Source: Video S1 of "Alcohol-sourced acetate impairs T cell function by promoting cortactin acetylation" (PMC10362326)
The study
The authors ask whether acetate, the main product of alcohol breakdown, affects the cytoskeleton and behaviour of T cells, using mouse T cells, human Jurkat T cells and alcohol-fed mice.

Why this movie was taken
To follow T cells in a three-dimensional environment. Jurkat cells expressing the red fluorescent protein mScarlet-H were embedded in a Matrigel dome and imaged with a Leica Thunder microscope (20x dry objective, z-stack of about 100 µm) for 3-4 hours. Cells were tracked with TrackMate and the tracks drawn with a track visualisation plugin, so the frames show a 3D plot, not raw fluorescence. Green lines are plot axes with ticks labelled 50 and 100; units are not printed, probably µm. Tracks run from blue to red; the paper does not explain the colours. Frame interval is not given and no clock is printed. From the file order this should be the control (no added acetate); a companion movie shows cells given 5 mM acetate for 48 h. The frames carry no label to confirm which.

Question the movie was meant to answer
How, and how far, do individual Jurkat T cells move within a 3D matrix in this condition, for comparison with the other?

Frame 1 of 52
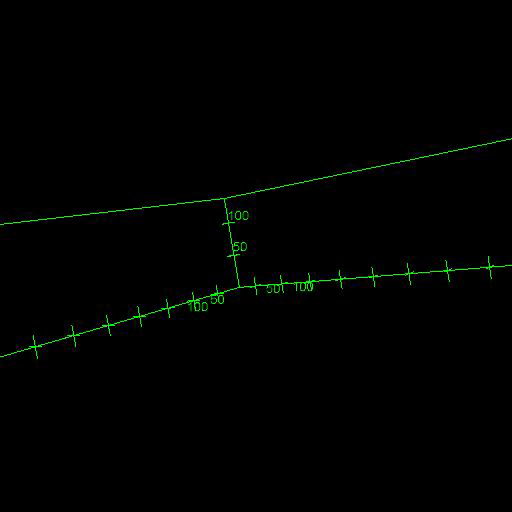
Jurkat cells, a human leukaemic T cell line, are suspended here in Matrigel, a laminin- and collagen IV-rich gel that confines them on all sides. In other work, T cells in such matrices move in an amoeboid way: branched actin polymerisation pushes the front forward, myosin II contracts the rear, and the cell squeezes through gaps with only weak adhesion, the stiff nucleus often limiting passage. No chemokine gradient is mentioned, so any movement should come mainly from each cell's own polarity and from local matrix resistance, probably giving wandering paths with pauses rather than a shared heading.

The experiment probes whether acetate alters this machinery. Cells can convert acetate to acetyl-CoA, which feeds metabolism and protein acetylation, including that of cytoskeletal proteins; this is probably the untreated baseline.

No cell has yet recorded a displacement: the plotted volume is empty, as expected when a track needs at least two positions to be drawn. The emptiness therefore says nothing about cell number or viability, and cell shape and actin will stay hidden throughout. The axes, probably in µm, offer a scale: a Jurkat cell is roughly 10–12 µm across, so one 50-unit interval would span four or five cell diameters.

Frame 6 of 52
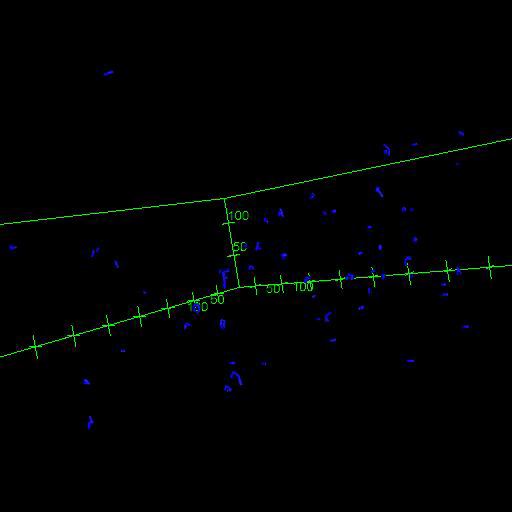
The Jurkat cells have begun to register displacements, and most are staying close to where they started. Several dozen short tracks now lie scattered through the gel, many probably no longer than about one cell diameter, though perspective makes lengths approximate. Such small steps could come from cells that protrude and contract without passing through the matrix, but centroid shifts and localisation error, especially in depth, could produce them too.

A few cells travel further. One cell in the foreground advanced, then turned sharply and headed back, leaving a hooked path; another, just under the right-hand upper axis, lengthened its track mainly in the last frame. The turn may mean that a blocked front collapsed and actin polymerisation restarted on another side, but the tracks cannot show this.

Neighbouring cells still point in different directions, as expected if each sets its own polarity, yet a weak common lean is already present. From about frame 4 more tracks extend toward one side than any other, and several short straight tracks have each gained some 2–5 units that way, so a small drift of the gel or stage is probably mixed with the cells' own movement.

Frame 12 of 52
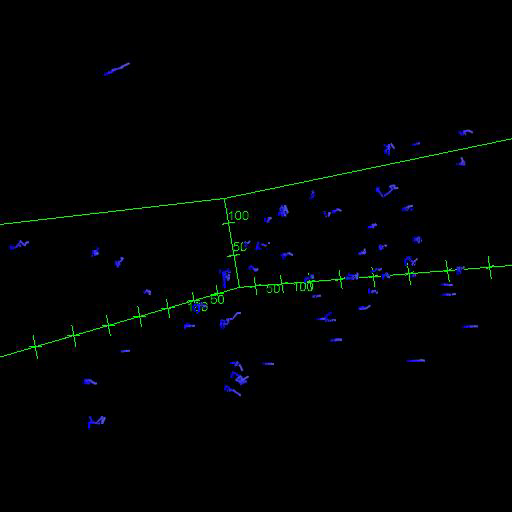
The Jurkat cells are still exploring locally, but much of their path growth is now a shared movement that is probably not migration. Most tracks lengthened toward the same side at frames 7–8 and 10–12. The straight parallel tracks, which lie on the lower and upper faces of the imaged volume, have each advanced about 9–15 units along one lateral axis, roughly a cell diameter. Cells steered by their own fronts would hardly all travel equally far on the same line. The similar shift at both faces fits movement of the whole dome or stage better than creep of a gel anchored to glass, which should shear; a common directional cue is possible but less likely.

Individual behaviour stands out against this shared shift. The cell under the right-hand upper axis turned sharply at frame 7, ran on to frame 8, then slowed and hooked back. Another, just in front of the origin, stayed compact until frame 9 before making an excursion that the shared shift explains only in part. Such pauses and bursts would fit a cell repolarising its actin and then finding a passable gap. Others, such as the one beside the vertical axis, keep folding back over the same ground, probably held by matrix resistance or unstable polarity.

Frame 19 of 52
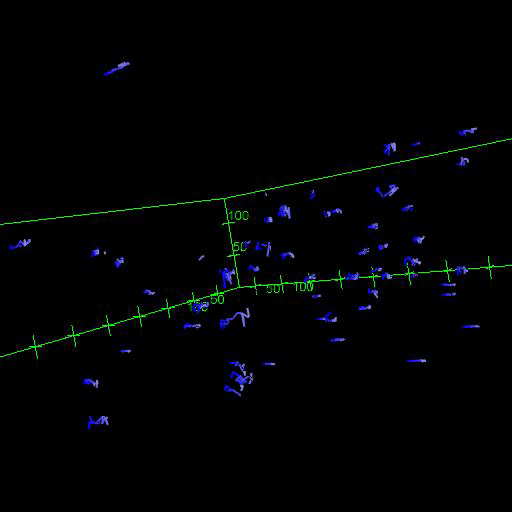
Most Jurkat cells remain confined, and the shared shift has slowed sharply: the straight tracks on the two faces of the volume gain only a few units after frame 12, against 9–15 before. This suits a stage or gel dome that settles after the start better than a sustained directional cue, although a fading cue cannot be excluded.

The cell in front of the origin stands out. It arcs over, drops quickly by frame 14, pauses, climbs back by frame 17, then steps sideways and upward by frame 19. It has undone the dip but not returned to its starting ground, from which it is displaced by at most about two cell diameters in the plane of view, shared drift included. An amoeboid cell could do this if its actin-rich front met resistance and polarity re-formed elsewhere, with the climb following an already deformed path. Another cell, near the vertical axis, makes one abrupt step at frame 13 and then hardly moves on. Both excursions run largely along what is probably the depth axis, where widefield localisation is weakest, so their lengths need caution.

A few short tracks begin at new sites, most likely through cells entering detection or broken track links; division cannot be judged here.

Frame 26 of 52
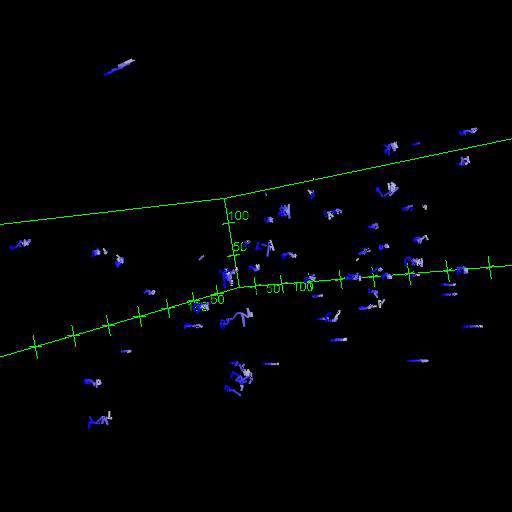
Most of the Jurkat cells remain caged, adding short folded steps over ground they already covered, while only a few relocate. The cell in front of the origin, earlier the most mobile, adds small steps until about frame 21 and then none, so its burst was not followed by persistence, unless the track was lost. One cell below the right-hand axis turns around frame 24 and moves roughly a cell diameter on a new heading, as if a fresh actin-rich front had formed; a foreground cell makes a similar step only at frame 26. Both steps run partly or wholly along the depth axis, so their lengths are uncertain. Even so, such unsynchronised switches point to cell-intrinsic polarity changes or local gel resistance rather than a shared cue.

The straight tracks still creep slightly the same way, so the residual drift has slowed but not ended. Near that turning cell, a short track starts at frame 21, with zigzag segments added from frame 24; these may be a motile cell or switched links between close neighbours. The newest segments share one shade across cells, so shading probably encodes time, not speed.

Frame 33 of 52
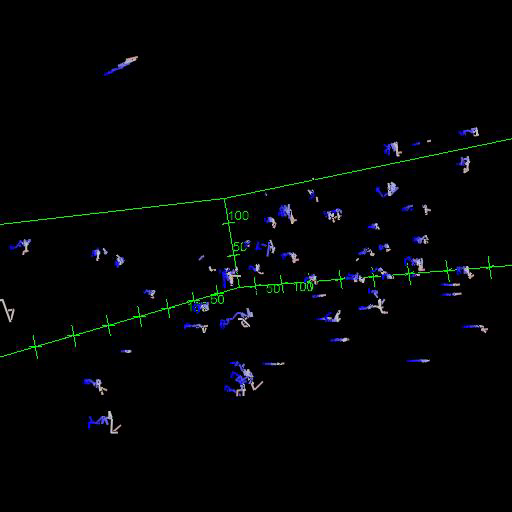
Most of the Jurkat cells stay caged, and the largest new displacements are shared, so they are probably not migration. At frames 28–29 many separate tracks bend the same way, down the axis that ends near 140 and so probably spans the stack depth, by up to roughly 10 units. At frame 33 about two dozen tracks step together again, this time sideways, in the direction of the early drift. Cells choosing new fronts independently would not synchronise like this; a focus shift and a stage or gel movement are likelier, though a common cue cannot be excluded.

The straight tracks escape the depth bend, probably because they lie on the faces of the stack, where depth changes cannot register. Several of them do share the sideways step, so they remain good evidence for lateral drift.

Individual activity is modest. A cell in the foreground cluster leaves a V-shaped path by frame 33, but its two arms coincide with the shared depth and sideways shifts, so the cell was probably mostly carried. In front of the origin a detached track segment begins at frame 28 and doubles back in short steps; it may be the earlier cell found again or a neighbour. A new track at the near edge starts at frame 27 and zigzags widely, but its longest step coincides with the frame-28 shift.

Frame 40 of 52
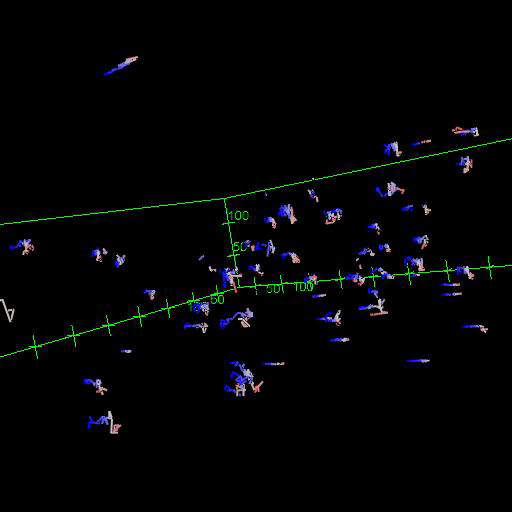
A few Jurkat cells switch to short, independent runs while most stay caged, and this is better evidence of active migration than the shared shifts earlier. The clearest is a cell seen above the right-hand upper axis, which perspective places in front of the far walls. At frames 34–35 it reverses and runs back past its starting point, at most about one and a half cell diameters in the plane of view, then hooks at frame 36 and slows. Running against the earlier drift, it probably rebuilt its actin-rich front on the opposite side and found a passable gap, although a linking error is possible.

The cell just under that axis leaves its compact territory at frame 38 and soon turns. Below the right-hand axis, a neighbour of the cell that turned at frame 24 backtracks from frame 35, undoing its share of the sideways step, then retraces that strip. The cell beside the origin makes a large step at frame 39, but probably along depth, so its length is uncertain.

The foreground-cluster cell stays near the end of its V-shaped path, adding only small folds, so it remains caged wherever the shared shifts left it. The zigzag track at the near edge gains nothing; that cell may have left view, dropped out of tracking or stayed still.

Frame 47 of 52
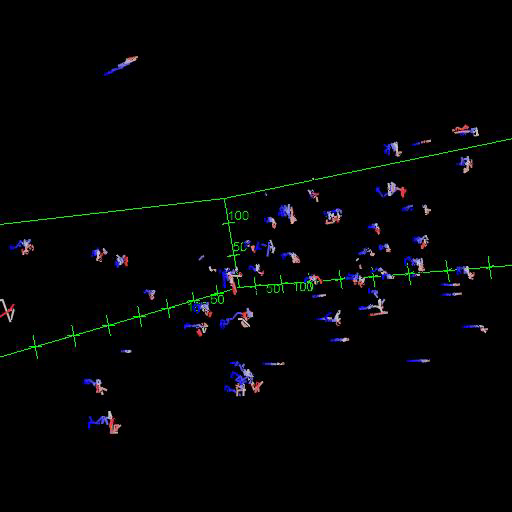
The Jurkat cells keep rearranging locally without gaining much ground, so the short runs seen earlier have not become sustained migration. The cell above the right-hand upper axis weaves back over part of its reversed run, and the one just under that axis takes only small steps around its new site. Probably each actin-rich front is short-lived, and a cell that finds a gap soon becomes caged again.

Small relocations remain unsynchronised: a cell in front of the left-hand axis makes a step around frame 42, largely along depth, and then lingers, its neighbour edges out by about frame 45, and the cell in front of the origin folds back through its own territory. This scatter favours cell-intrinsic polarity or local gel resistance over a shared cue. The straight tracks gain almost nothing, so either drift has stopped or those cells are no longer tracked.

The near-edge zigzag resumes at frames 46–47, so that cell was either picked up again or replaced by another linked to its track.

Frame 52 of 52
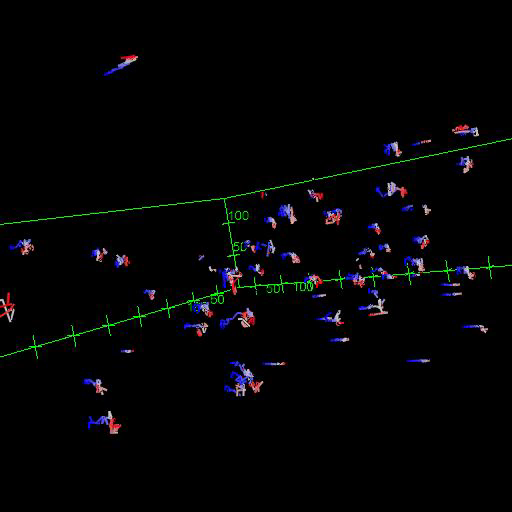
The Jurkat cells end the recording much as they spent it: active but mostly caged, with their newest steps folding over ground already explored. The cell in front of the origin adds a compact loop at frames 50–52, and a cell to the right of the vertical axis's 100 mark criss-crosses its territory around frame 49. Probably each protrusive front forms and collapses before the cell body can pass a gap, although localisation error contributes: through the recording, about half of the measurable individual steps run near the depth axis, against a third expected by chance. The cell nearest the viewer, whose long straight path is the shared drift seen close up, jumps back at frame 52, but one step cannot establish a reversal.

A weak common step toward the old drift side appears at frame 50, and at least two straight tracks gain slight new tips, so those cells are still followed and residual drift may persist. The near-edge zigzag swings again, and a short track near the upper axis appears only at frame 52; both could be linking artefacts.

Overall, the straight tracks were carried about 13–22 units along one axis, more than a cell diameter. Shared drift therefore supplied much of the net distance, and comparison with acetate needs drift-corrected displacement and persistence.

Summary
Jurkat T cells in Matrigel probably move by amoeboid cycles, in which actin polymerisation protrudes a front, myosin II contracts the rear, and the cell advances if its nucleus passes the gap. The tracks report cell position only. If 52 evenly spaced frames cover the 3–4 hours, each interval is about 3.5–5 minutes. In another movie of this study, T cells extend and withdraw several protrusions within about a minute, so each step here probably averages many of them.

By frame 6 most cells had made only short steps. By frame 12 many tracks had lengthened the same way, through a shared drift of about 9–15 units that slowed by frame 19 and reached about 13–22 units by the end. The cell in front of the origin moved aside, dipped along depth and climbed back (frames 10–19) without regaining its start. Others turned at different times (frames 24–26), as expected if each cell sets its own polarity. Many tracks bent together along depth at frames 28–29 and stepped sideways together at frame 33, probably through focus, stage or gel movement. One cell above the right-hand upper axis reversed and ran at frames 34–35, then lingered. Through frame 52 most cells folded back over explored ground, with little net gain of their own.

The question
The movie answers partly. Most tracked cells stay within roughly one to a few cell diameters of their start, making tortuous, repeatedly reversing paths, and shared drift alone accounts for more than one diameter. A few make brief runs of about one or two diameters, but none visibly sustains one. Frames 10–19, 24–26 and 34–38 best show individual motility; frames 26, 40 and 52 show persistent confinement.

Exact speeds and distances cannot be read, because units and interval are unprinted, most cells' distance from the viewer is unknown, and drift, depth error and linking mistakes contribute. The frames do not confirm that this is the control. The companion track movie also shows mostly folded paths and a shared drift, with a few larger excursions, but its different cells and viewpoint prevent comparison by eye. An acetate effect cannot be judged without replicates and drift-corrected displacement and persistence.

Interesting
1. Some cells go back along their own paths (the cell in front of the origin, frames 14–17; the cell above the right-hand upper axis, frames 34–47). Deformed matrix may leave an easier route, or polarity may flip between two ends. Confidence is low to moderate, since the first excursion runs along depth. Imaging labelled matrix with an F-actin reporter, and inhibiting myosin II, would help separate these.

2. Only a few cells make runs while neighbours stay caged. Local pore size, nuclear stiffness or cell-cycle state could differ. I am moderately sure of the heterogeneity, not its cause. Nuclear and cell-cycle reporters, matrix imaging and gels of varied density would test it.

3. The straight, flat tracks show almost no wandering. Perspective places them on the lower and upper faces of the stack, where depth movement is hidden, and all travelled a similar distance along one axis, so I am fairly confident that these cells were carried passively. Whether they are immotile, dying or simply caged is unknown. If they are ordinary cells, much of the folding elsewhere may be depth error, since about half of the measurable individual steps run near the depth axis. A viability dye, embedded fluorescent beads and a deeper stack would test this and supply a drift correction.

